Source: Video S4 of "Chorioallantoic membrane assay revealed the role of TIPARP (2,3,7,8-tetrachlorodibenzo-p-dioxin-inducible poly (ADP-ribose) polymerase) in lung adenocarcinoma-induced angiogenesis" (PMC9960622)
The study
The authors place human lung adenocarcinoma cells, or organoids made from them, on the chorioallantoic membrane (CAM, the breathing membrane of the chick embryo) of fertilized hen eggs, and study the grafts and the vessels near them.

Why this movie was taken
It is the non-treatment member of a pair; the other egg received bevacizumab, a drug against VEGF. The organoids combine A549-OKS cells (A549 carrying OCT3/4, KLF4 and SOX2), HUVECs and mesenchymal stem cells. In this experiment they were grafted on embryonic day 10, filter paper with or without drug was placed nearby on day 12, and eggs were observed on day 14; the caption does not repeat the day. Live colour video from a TOKU Capillaro, a magnifying blood-flow camera; no fluorescent marker is described, and moving red blood cells show the flow. Single view; a later part is labelled 'high power field'. Frame interval is not given, and scale is not reliably readable.

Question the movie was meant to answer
What do the vessels and blood flow look like around an organoid graft without the drug?

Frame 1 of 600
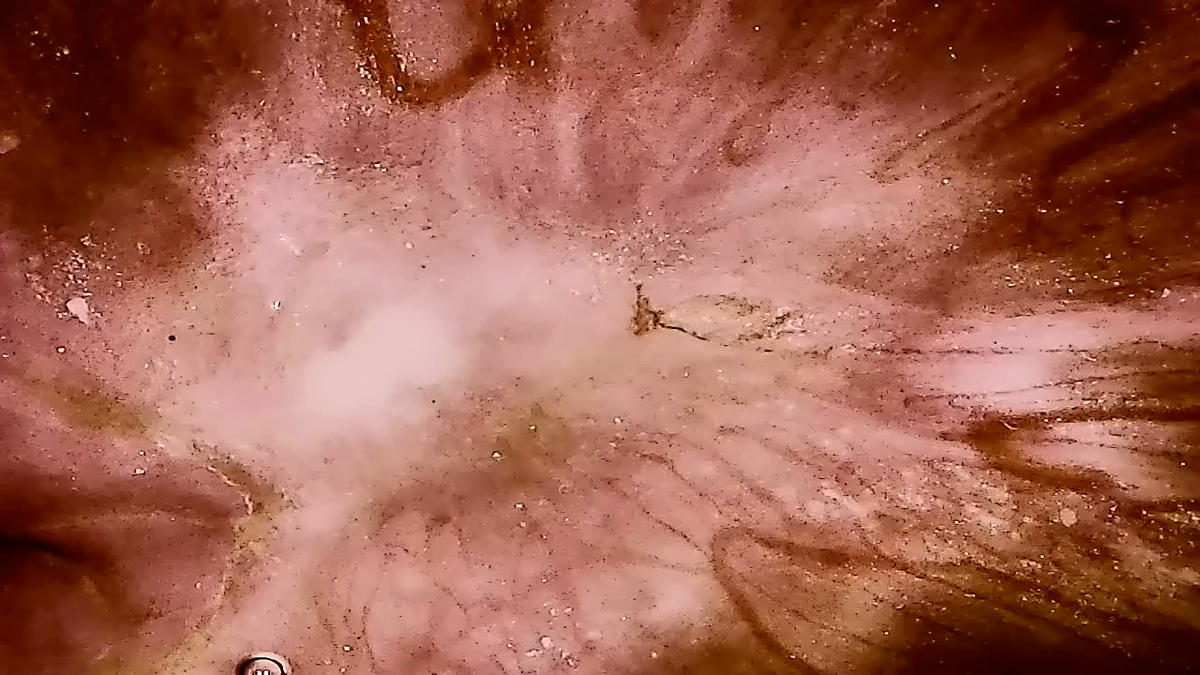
The chorioallantoic membrane is the chick embryo's breathing organ: heart-driven blood passes from allantoic arteries through a dense capillary plexus, exchanges gas and returns by veins. Here it also hosts a human organoid of A549-OKS cancer cells, HUVECs and mesenchymal stem cells. Such grafts need host blood once diffusion falls short, and in other tumours hypoxic cells release VEGF, which makes nearby endothelium sprout and leak. With no bevacizumab to trap VEGF, this egg shows the untreated vessel response.

Host vessels already surround the graft and converge on it. Haemoglobin makes blood dark, so the cloudy, pale central tissue, probably the organoid with thickened membrane over it, has little visible blood at its surface, although opaque tissue could hide deeper vessels. Around it, fine vessels run inward like spokes, and broader blood-filled trunks lie at the periphery, several of them bending sharply back on themselves with the bend toward the graft. This spoke-wheel layout fits attraction of vessels by graft-derived factors, but it is not specific to a tumour: on this membrane even cell-free silk scaffolds induce a spoke wheel, only later than scaffolds seeded with stem cells [PMC8074929]. A contracting graft could also pull existing vessels into line, and one frame cannot separate growth from traction. Nor can it show flow: the vessels contain blood, but whether the red cells are moving, and which way, needs later frames.

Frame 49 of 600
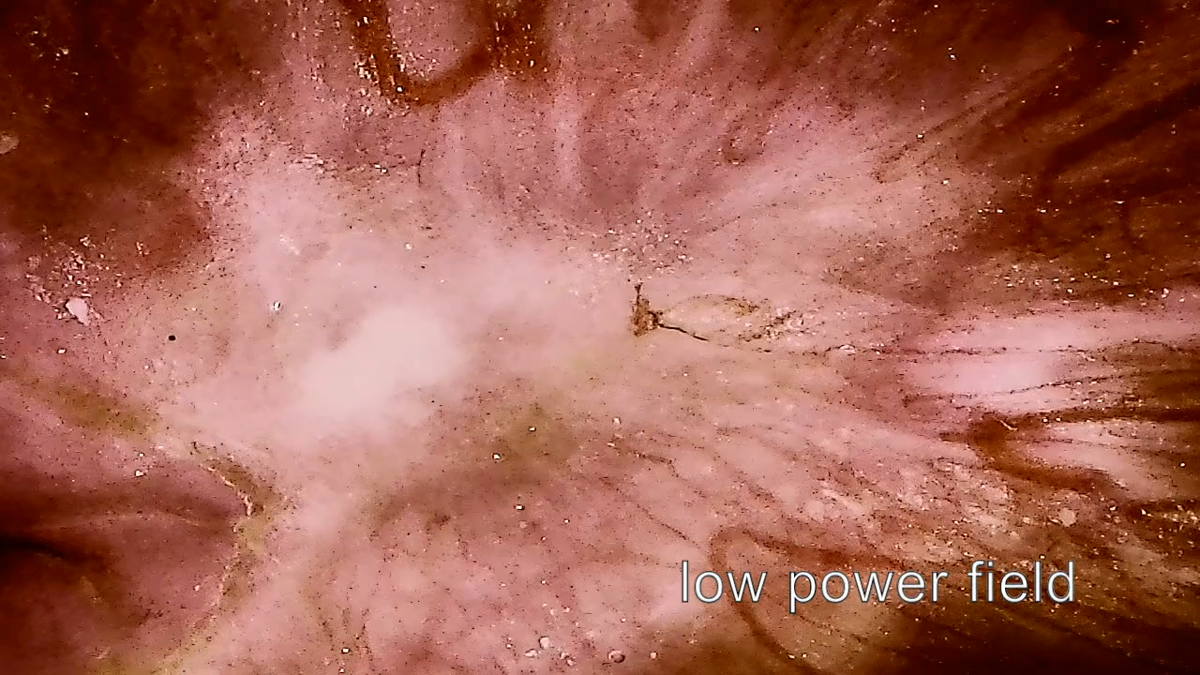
Red cells are moving in at least one fine host vessel beside the graft. Between the two limbs of the hairpin trunk runs a thin, dark line, and once the shared tissue motion is discounted, small dark clumps in it step toward the hairpin's bend, which is also toward the graft. The clumps keep to the line of the vessel, so they are probably packed red cells, though the signal is faint at low power. The broad trunks show no such movement, which is not evidence of stasis: densely packed red cells can merge into a uniform dark column even when they are moving.

The whole bed meanwhile swings back and forth several times, by up to about one hundredth of the field width, at irregular spacing. Graft and vessels go together, so embryonic movement or the camera probably carries them. The trunks stay filled, keep their calibre and gain no branches, as expected when sprouting and remodelling take hours to days.

The hairpins' bends point toward the graft. Contracting graft stroma, perhaps helped by the mesenchymal stem cells, could tent existing vessels inward this way, while directed growth could also lengthen them into loops. The persistent shape does not decide between the two.

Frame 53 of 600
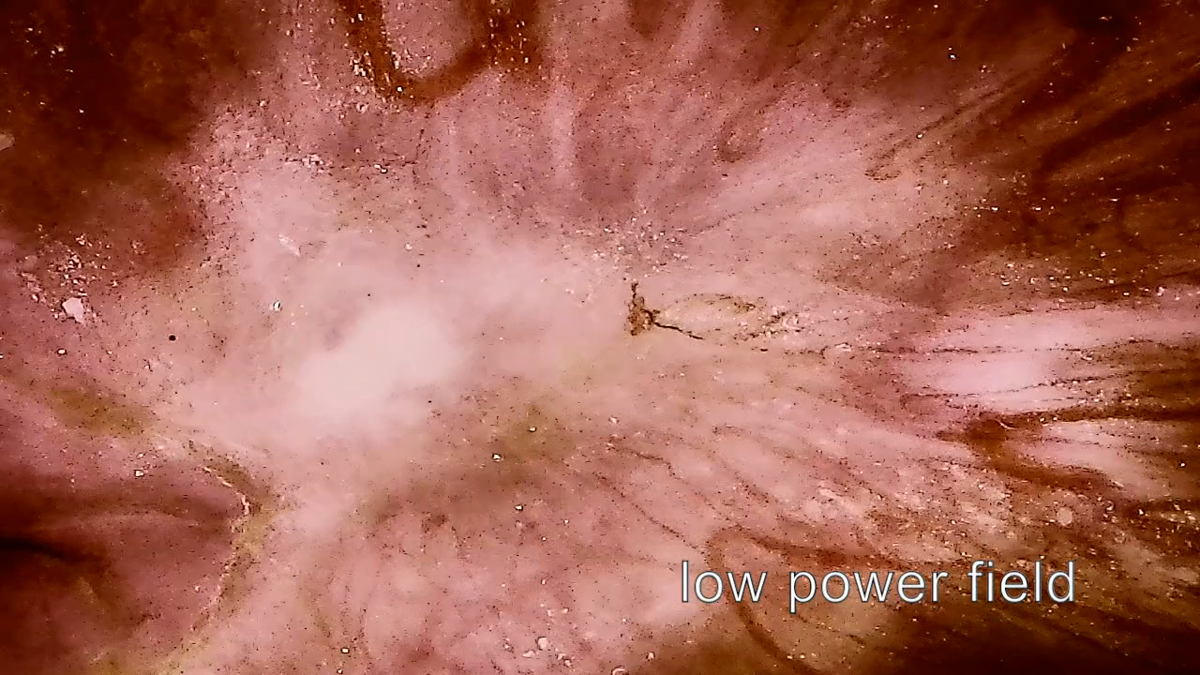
The membrane, graft and host vessels jump together by about one hundredth of the field width, away from the hairpin side, then mostly return, while vessel shape and filling hold. The hairpins, the spoke-like fine vessels and the pale graft all move in much the same direction, and no loop visibly tightens, opens or changes calibre. This is near-rigid displacement of the whole bed, not vasoconstriction, local graft contraction or blood advancing through a vessel.

The membrane floats over a moving embryo, so embryonic movement, amniotic contraction or the pulse could carry it along. Slight camera motion would look the same: a few specks stay put while the tissue shifts, so they probably sit on the optics and show only relative movement. Swings of similar size came shortly before at uneven spacing, which does not look like a regular heartbeat, although sampling could hide one.

The hairpins keep their bends throughout, so their shape does not depend on this brief movement, which leaves traction and directed growth equally open. The interval is too short to follow red cells along a vessel.

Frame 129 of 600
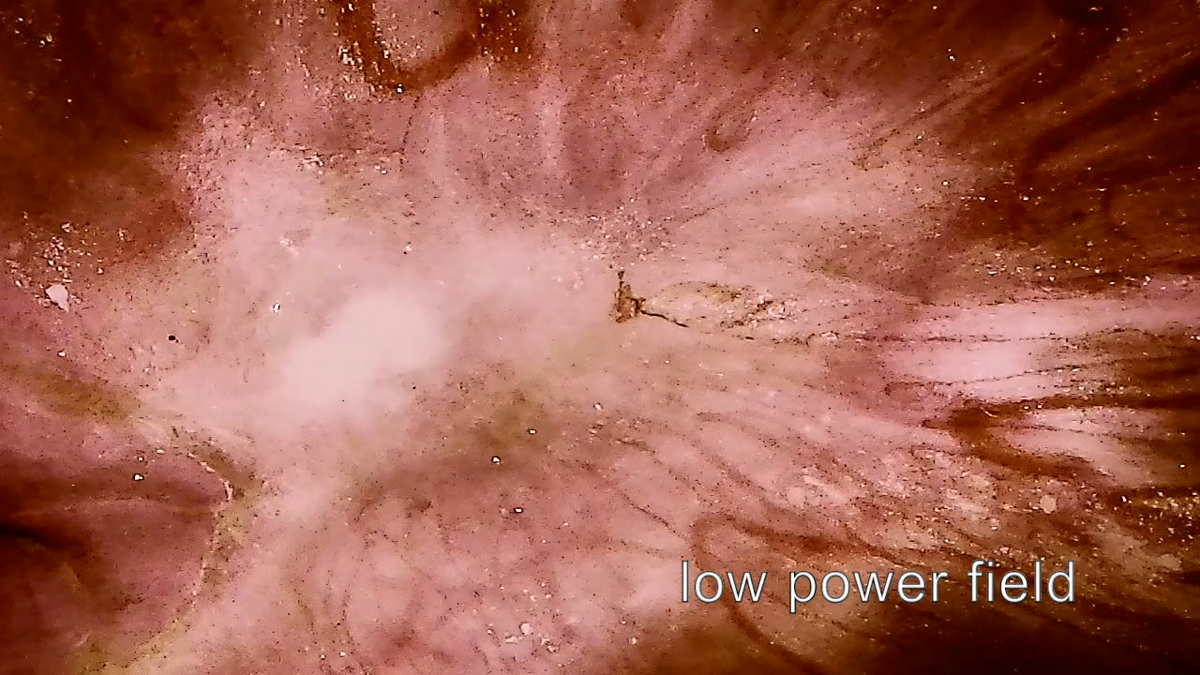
Blood keeps moving through the fine vessel between the hairpin's limbs: faint dark clumps again advance along it toward the bend and the graft, while the untreated vascular bed holds its form. This flow must be separated from the tissue's own drift, which carries graft, spoke-like vessels and trunks together in one general direction, with small reversals and one abrupt step. They have not returned by the end, so the displacement is not one clean out-and-back beat. The trunks keep their bends, filling and calibre, which again points to passive movement of the membrane over the embryo, or camera drift, rather than vasomotion or active graft contraction.

The hairpin beside the graft stays filled in both limbs, so neither visibly empties. It could be one vessel folded on itself or two vessels meeting near the graft, and flow direction in its own limbs, still unseen, would help separate these.

Some fine dark lines beside it look beaded and keep that pattern as the tissue moves, unlike the perfused line between the limbs. They may be stalled red-cell columns, or membrane creases lined with particles, so not every spoke should be counted as a flowing vessel.

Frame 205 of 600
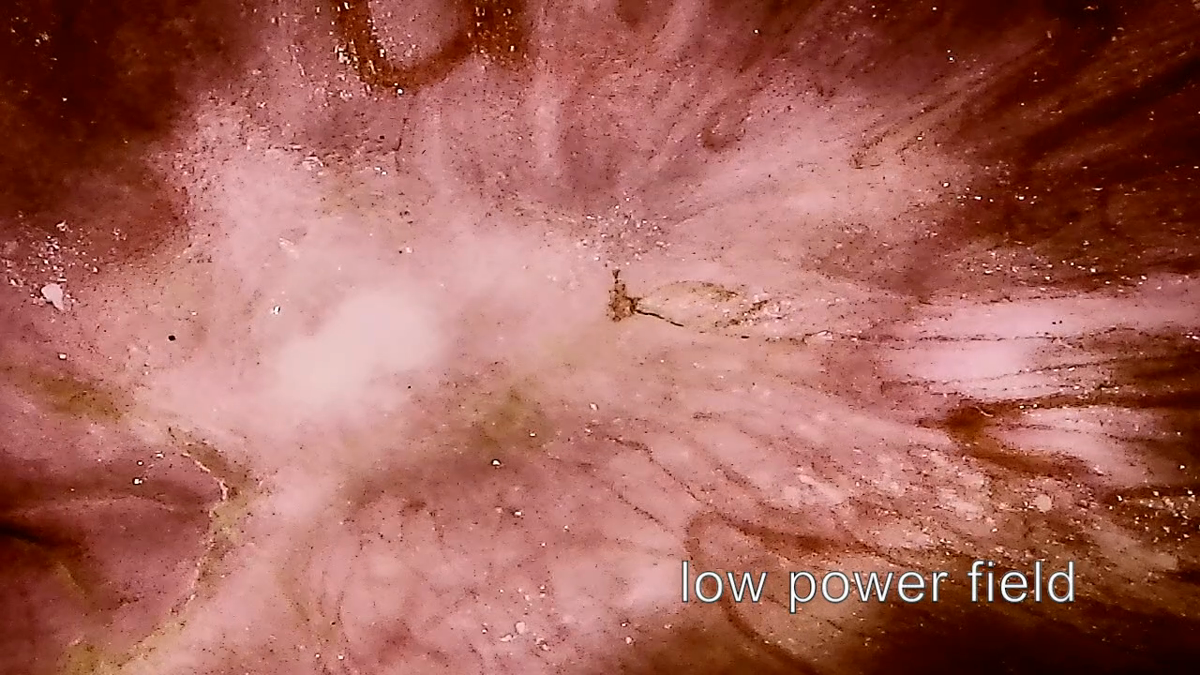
The vascular bed keeps its architecture: the hairpin trunks stay filled, and no branch, constriction or leak appears. In the fine vessel between the hairpin's limbs, red-cell clumps still step toward the bend, so blood is reaching the graft's margin. Graft and vessels are carried a few more small steps in nearly the same direction and keep their spacing. This fits continued passive drift of the membrane or camera, and it shows no active pull by the graft on this timescale. Any traction that shaped the hairpins would have to be slow, or already complete and now held by stiff tissue.

Several single dark specks travel separately across the field: one passes over a hairpin trunk and on toward the graft, and others leave the graft's pale margin. Each follows a smooth path that ignores the vessels, so these are probably particles drifting in the fluid film over the membrane, not circulating cells.

Along the beaded dark lines beside the graft, gaps and grains stay at the same places, whereas red cells in a perfused vessel change the pattern. Particle-lined creases, or stalled blood, are therefore more likely there than flowing capillaries. The smooth, filled trunks could be flowing without showing it.

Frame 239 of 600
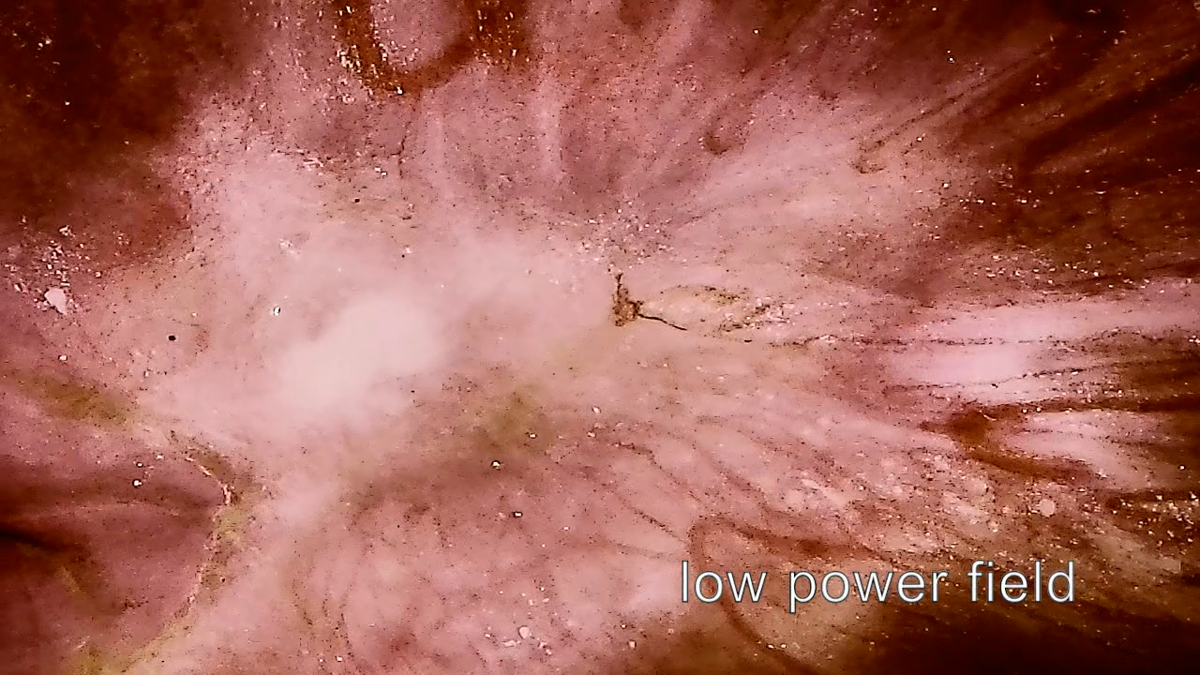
The graft's vascular bed keeps its form: the hairpin trunk stays filled through both limbs, with no visible change in calibre, while graft and vessels shift together by a small amount, now back toward the hairpin side. Red-cell movement in the fine vessel between the limbs is only faint over this short stretch.

More conspicuous is a pair of dark specks that moves independently of the tissue. It starts over the pale strip beside the hairpin and travels steadily and obliquely toward the hairpin's bend, keeping its spacing. It cuts across the strip instead of following a vessel, so these are not red cells carried by blood flow. Like the single specks before them, they are probably particles drifting in the thin fluid film over the membrane, although the frames cannot identify them. The smooth path shows no pulse-like stepping.

The beaded lines nearby keep their grain pattern while the specks pass, which again favours particle-lined creases or stalled blood over flowing capillaries. Flow inside the broad, filled trunks remains unresolved at this magnification.

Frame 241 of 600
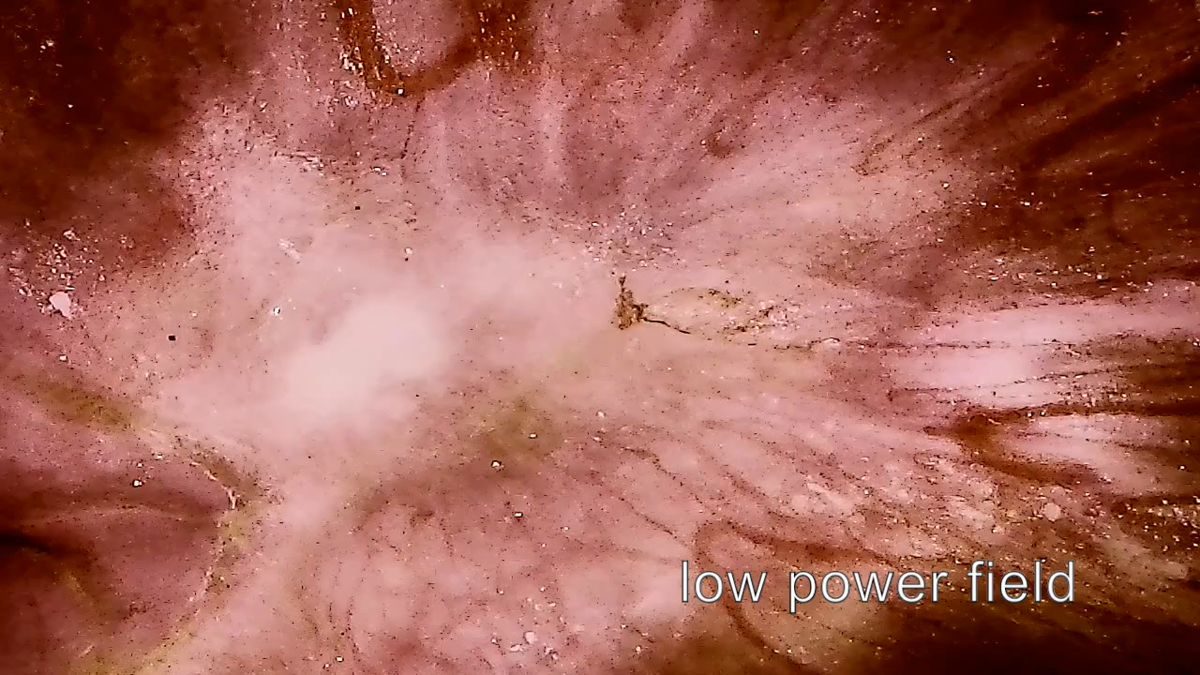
The membrane makes a quick, small shift, carrying the graft and its host vessels together toward the hairpin side. The pale organoid tissue, the fold at its far edge and the hairpin all move by a similar amount, while a few specks stay put. The graft is therefore not visibly drawing the vessels inward or relaxing its hold on them. A brief embryonic movement or a nudge of the camera could do this, and two moments cannot separate them.

The hairpin keeps both limbs filled and its calibre unchanged, so there is no sign of vasoconstriction or of blood being squeezed out. Fine lines look crisper across vessels and non-vascular surface alike, which suggests a change in image sharpness rather than capillaries filling with blood. The interval is too short for vessel growth, or for following red cells along a vessel.

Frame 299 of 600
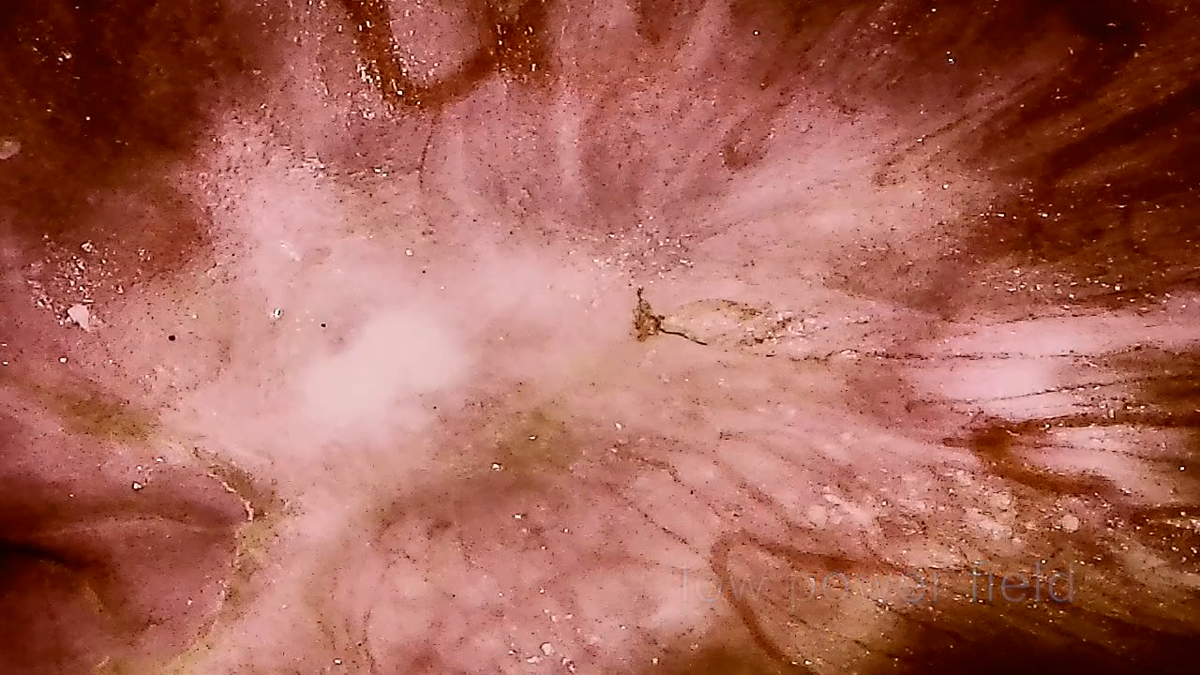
The membrane is carried back toward the hairpin side in a run of quick steps, then a later smaller rise, with only slight settling after each. By the end this has undone nearly all of the drift seen since the start, so the displacement is reversible. Near-equal travel of the graft's margin, the spoke-like vessels and the hairpin means the bed neither stretches nor tightens around the graft. Embryonic movement beneath a soft membrane could do this, as could a re-aimed camera, and without a known frame interval the steps cannot be matched to a heart rate.

Red cells keep moving in the fine vessel between the hairpin's limbs, still toward the bend while the tissue itself travels the opposite way. That opposite movement is good evidence that the flow is not left-over drift. The hairpin keeps both limbs filled, and the beaded lines keep their grain pattern as they ride along. Several more dark specks drift smoothly over the graft and across the vessels, probably surface particles.

The low-power label is fading out. To this point the untreated egg has shown a blood-filled, graft-centred vascular layout and one perfused fine vessel running toward the graft; flow in the trunks is still not visible.

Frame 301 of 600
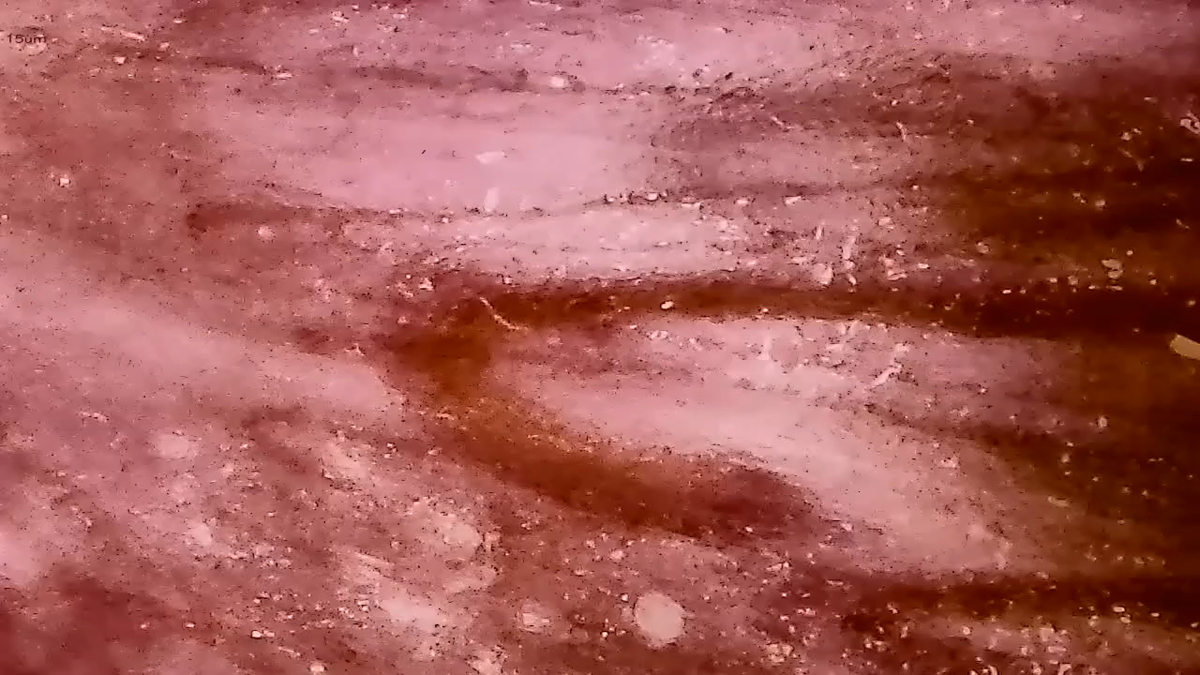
The hairpin vessel is now seen at higher magnification, so its apparent widening is not vasodilation. The pale strip and the round pale body beside it keep their places relative to the bend, which identifies it as the same host vessel. The recording has been cut here, with unknown time between the views, so nothing can be read as growth or filling across it.

The blood column is continuous around the bend, which supports one folded vessel, though two vessels joining there would look alike. One limb widens and darkens away from the graft; the other fades, as it did at low power, probably by dipping under cloudier tissue. Blood at the bend looks lighter than in the darker limb, perhaps because the column is thinner or shallower; oxygenation cannot be judged from this. A faint dark extension points from the bend toward the graft, possibly a small branch or a crease.

The fine vessel between the limbs, in which red cells moved at low power, is now a clearer row of dark clumps. A single view cannot show whether they, or the blood in the hairpin itself, are moving.

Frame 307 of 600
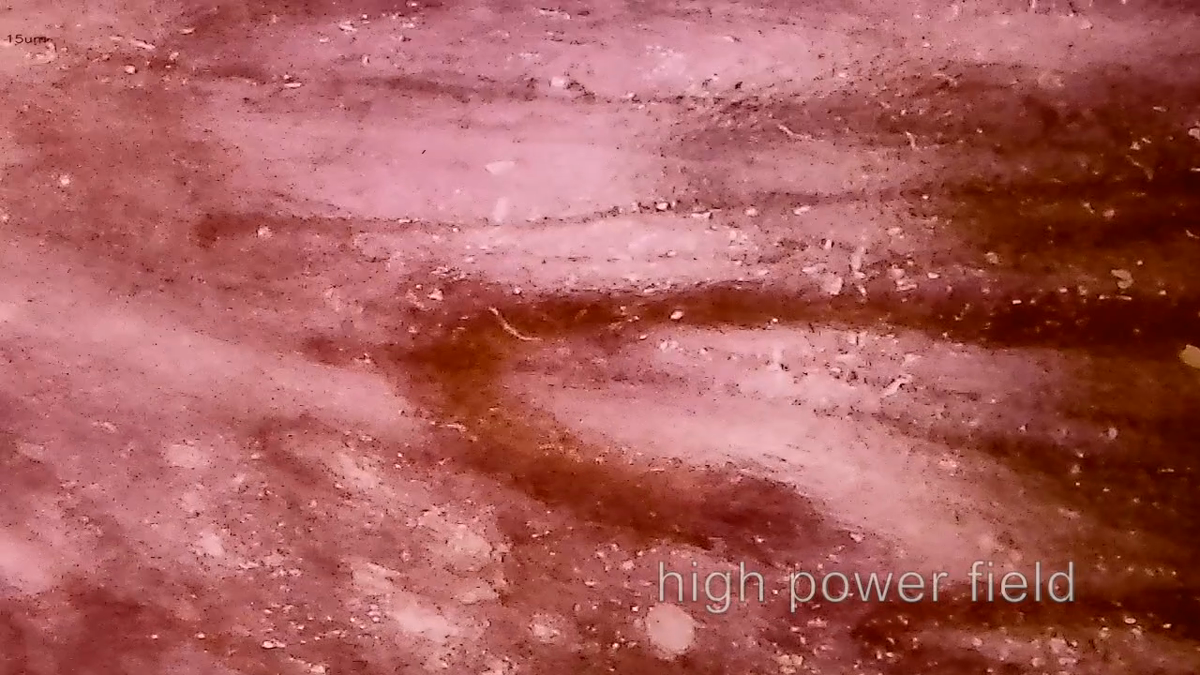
The hairpin vessel stays filled around its bend while the whole bed is carried by a small, quick displacement. The vessel first holds still, then the bend, both limbs and the neighbouring round pale body step away together and settle only slightly further on. Their spacing barely changes, so the movement probably comes from the embryo beneath, the pulse or the camera, and not from vessel contraction. A single step gives no rhythm.

The hairpin's blood column shows no travelling gaps or grains, and the darker patch in the fading limb keeps its outline and rides with the wall. That patch is therefore probably a fixed difference in blood depth or overlying tissue, rather than a moving bolus. A dense column could still be flowing unseen, as could blood moving too fast for this sampling. The stretch is too short to follow the clumps in the fine vessel between the limbs. The beaded lines again keep their pattern, consistent with particle-lined creases or stalled blood.

